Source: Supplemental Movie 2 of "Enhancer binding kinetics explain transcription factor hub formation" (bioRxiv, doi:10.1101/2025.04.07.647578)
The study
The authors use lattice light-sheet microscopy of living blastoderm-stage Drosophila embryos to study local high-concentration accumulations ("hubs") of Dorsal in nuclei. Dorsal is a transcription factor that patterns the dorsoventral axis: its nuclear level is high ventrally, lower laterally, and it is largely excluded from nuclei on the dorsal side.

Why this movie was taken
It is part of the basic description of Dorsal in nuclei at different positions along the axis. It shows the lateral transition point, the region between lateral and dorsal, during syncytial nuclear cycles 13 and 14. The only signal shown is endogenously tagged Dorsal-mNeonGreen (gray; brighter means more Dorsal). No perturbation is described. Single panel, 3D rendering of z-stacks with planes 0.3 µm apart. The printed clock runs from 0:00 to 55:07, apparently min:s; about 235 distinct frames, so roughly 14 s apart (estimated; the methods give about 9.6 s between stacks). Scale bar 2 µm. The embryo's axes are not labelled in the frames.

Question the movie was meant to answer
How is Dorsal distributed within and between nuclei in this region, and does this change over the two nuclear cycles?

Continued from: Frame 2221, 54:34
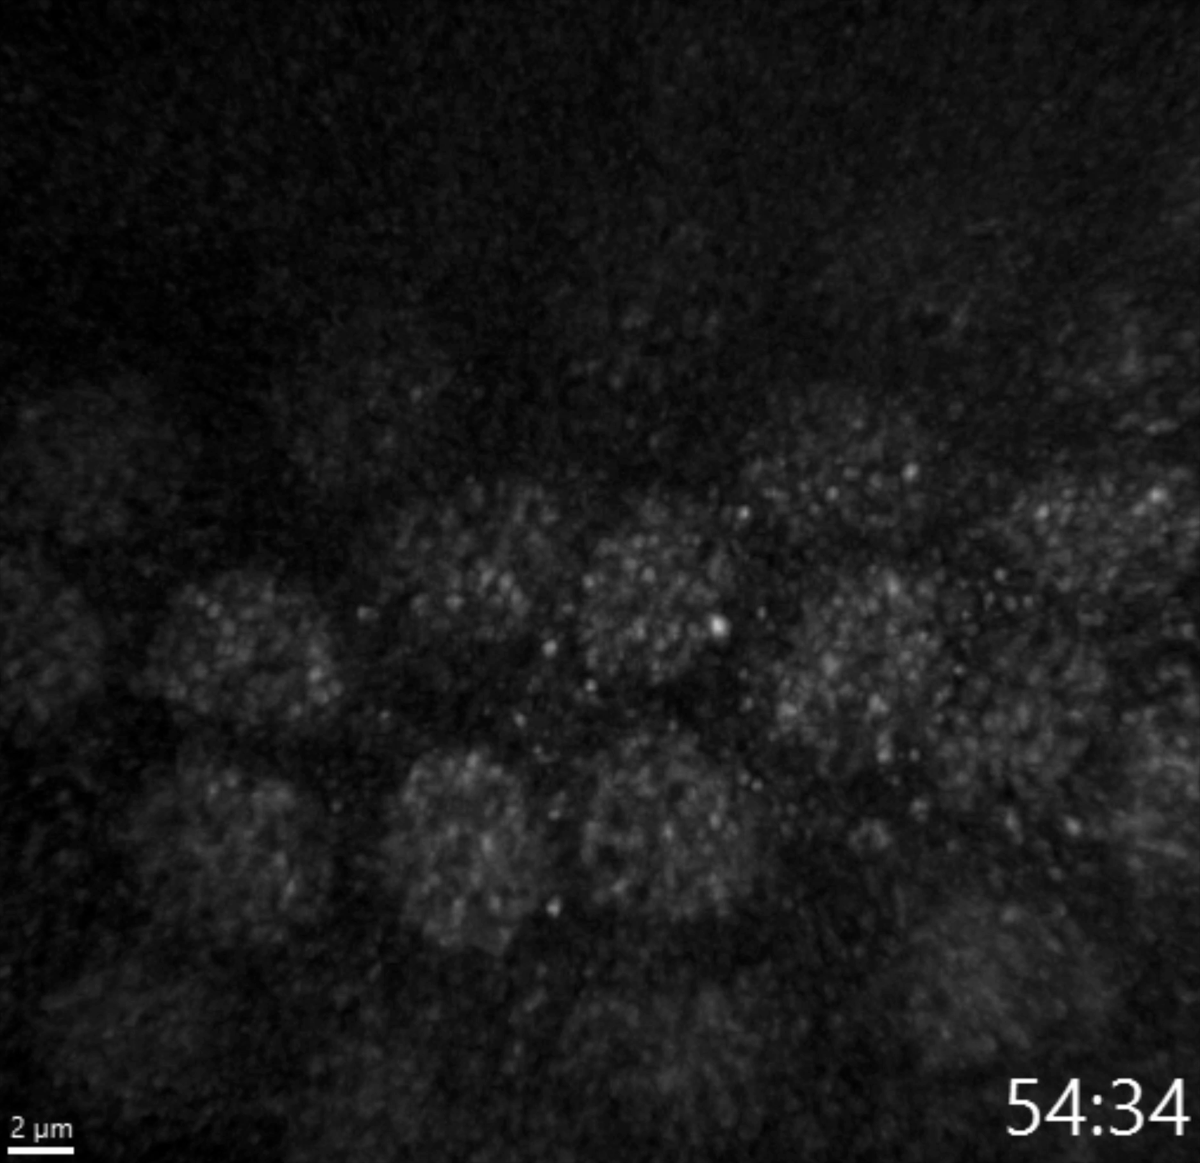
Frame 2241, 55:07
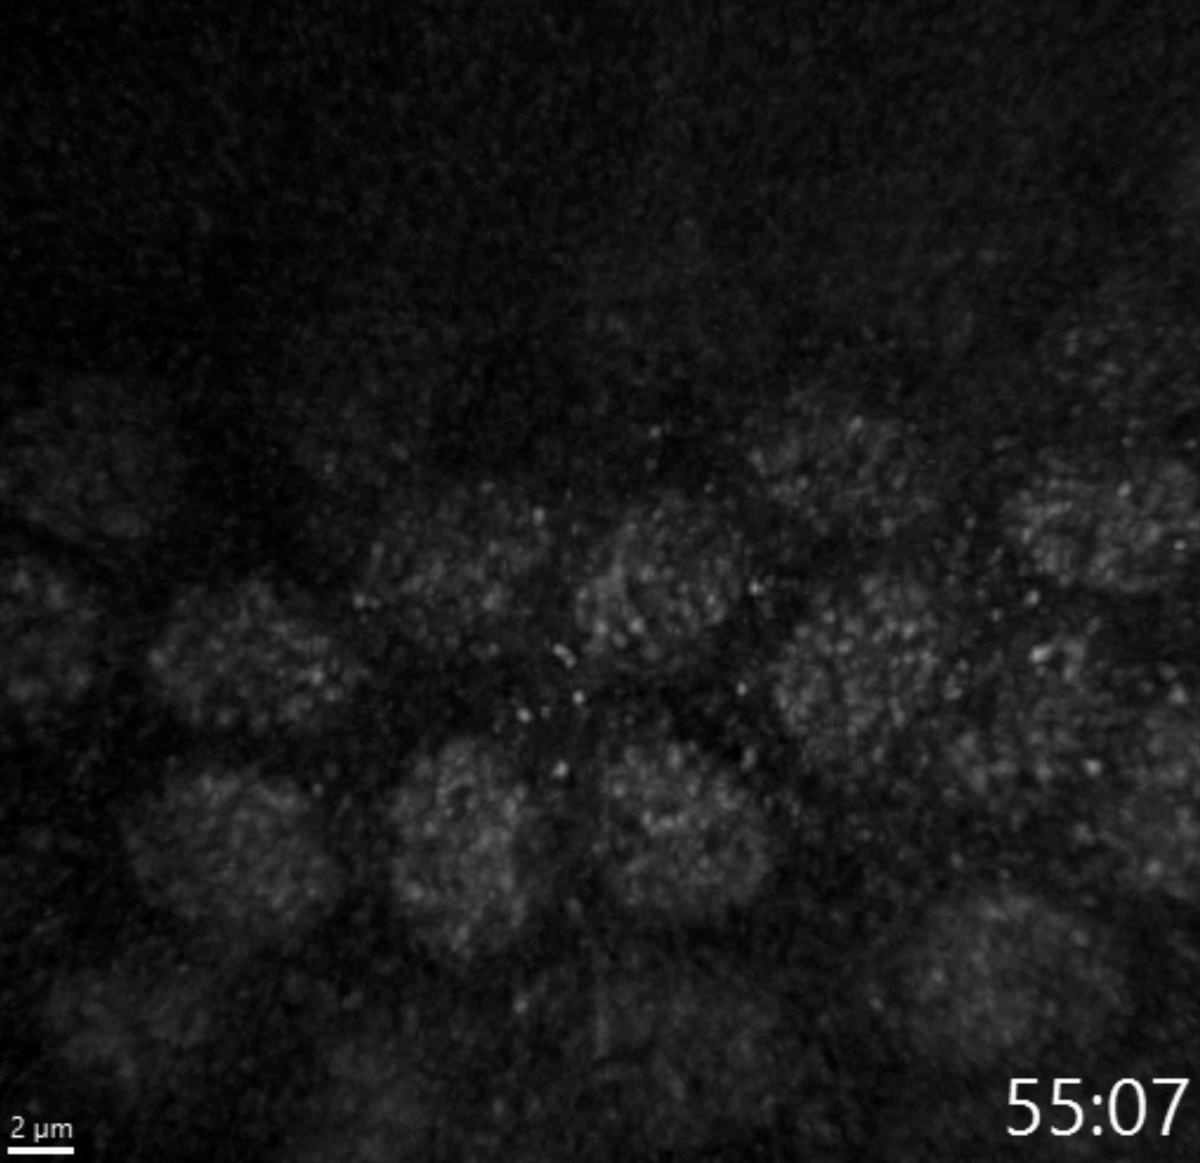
The cycle 14 nuclei end the movie with their Dorsal pool steady: both middle rows stay 5 to 6 µm wide and brighter than the cytoplasm, while nuclei farther up are rounded but faint. The slight dimming is too brief and widespread to call export.

Bright spots behave differently inside and outside nuclei. A small group in the cytoplasm between the rows keeps nearly the same arrangement from 54:34 to 55:07, drifting under 1 µm, as expected of lasting particles, perhaps vesicles or Dorsal aggregates. Within nuclei, the fine mesh resembles itself 11 s later no more than empty cytoplasm does (correlation about 0.31 for both, against 0.44 for the group of particles), so few specks can be followed; this allows short-lived hubs but cannot separate them from noise and nuclear rotation. The bright rim spot is gone from its place by 54:45; a dimmer one about 1.5 µm away in the cytoplasm may be the same particle.

Across the movie, outlined nuclei went from depleted in cycle 13 to modestly filled and graded in cycle 14, with speckling in both. The mitotic areas linking the two cycles hardly moved, and nuclei now fill with Dorsal even about as far up as the emptiest cycle 13 nuclei lay, so sideways movement of the embryo does not explain the switch.

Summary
Weak Toll signalling should free little Dorsal from Cactus between lateral and dorsal, so nuclear level depends on a close balance of import, export and retention. At 0:00 Dorsal was unsorted. Cycle 13 nuclei then lost Dorsal gradually: mid-field ones fell from about three quarters of the surrounding cytoplasmic level at 1:30 to half at 6:49 and a third by 11 min, while keeping bright specks; lower nuclei stopped near 0.7 and upper ones at 0.1–0.3. From 14:56 Dorsal spread into nuclear regions as, probably, envelopes opened in mitosis. By 16:24 these regions were nearly twice as bright as their surroundings, and by 21:45 Dorsal was again a haze.

From 22:07 new cycle 14 nuclei imported Dorsal. By 26:11 lower rows were broadly filled, the next row was speckled around dark gaps, and none was resolved beyond. The whole signal then dimmed to about 29:30–36:30, probably largely an imaging effect. Nuclei were bright again by 47:45, but the cytoplasm between them had brightened too, so contrast stayed lower than at 26:11. Nuclei reached 5–6 µm and held a modest, steady pool to 55:07, while faint filled nuclei emerged farther up from about 44 min. Nuclei here thus appear close to a tipping point between depletion and modest filling.

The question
Largely answered for levels, partly for hubs. Within nuclei, Dorsal is uneven: specks stand out above the cytoplasmic grain in depleted mid-field cycle 13 nuclei (6:49–14:23) and form a mesh with dark gaps in cycle 14 (26:11, 36:30, 55:07). Local accumulation therefore does not require a high nuclear average. Another study found DNA-bound and mobile Dorsal clusters only above about 30 nM nuclear Dorsal (PMC12947891); absolute levels cannot be read here. Between nuclei, levels fall from the lower rows upward in both cycles, so ventral probably lies below, although curvature and depth contribute. Outlined nuclei changed from depleted to modestly filled between cycles; the mitotic regions moved less than about 1 µm, so sideways embryo movement does not explain this. Speck patterns are mostly redrawn within 11 s, although part of the pattern carries over for about 30 s in cycle 13 and early cycle 14. Noise, nuclear rotation and repeated stacks prevent a lifetime measurement. DNA binding is not shown.

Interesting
1. Dorsal overshoots the cytoplasmic level in mitotic nuclear regions (about 15:07–20:30). Organelle exclusion from the membrane-enclosed spindle region could leave more room for soluble protein, as proposed for tubulin and inert molecules (PMC11222656); binding to spindle or chromosomes is an alternative. The overshoot is fairly certain, its cause is not. Image Dorsal with histone, tubulin and an inert fluorescent protein.

2. A nucleus disappears from the second row and a Dorsal-poor body about 5 µm wide takes its place (31:31–42:57), with no filled nucleus seen there afterwards. Other Dorsal-poor bodies lie farther up from about 20:10, before nuclei re-form, and at the right margin around 33 min, so yolk or lipid bodies do come this close to the surface. A nucleus may have sunk inward, or such a body may have displaced it. The replacement is clear, its identity is not. Deeper stacks with histone and membrane markers would tell.

3. Compact spots between cycle 14 nuclei keep their arrangement from 54:34 to 55:07 while the nuclear mesh changes. In the same study's ventral field such spots are far more numerous than in its lateral field at equal contrast, also when no nuclei are visible, which argues against simple autofluorescence. They may be Dorsal aggregates or vesicles carrying it; confidence is moderate that they are lasting particles, low on identity. Compare untagged embryos, co-image Cactus, Toll and endosome markers, and track faster.

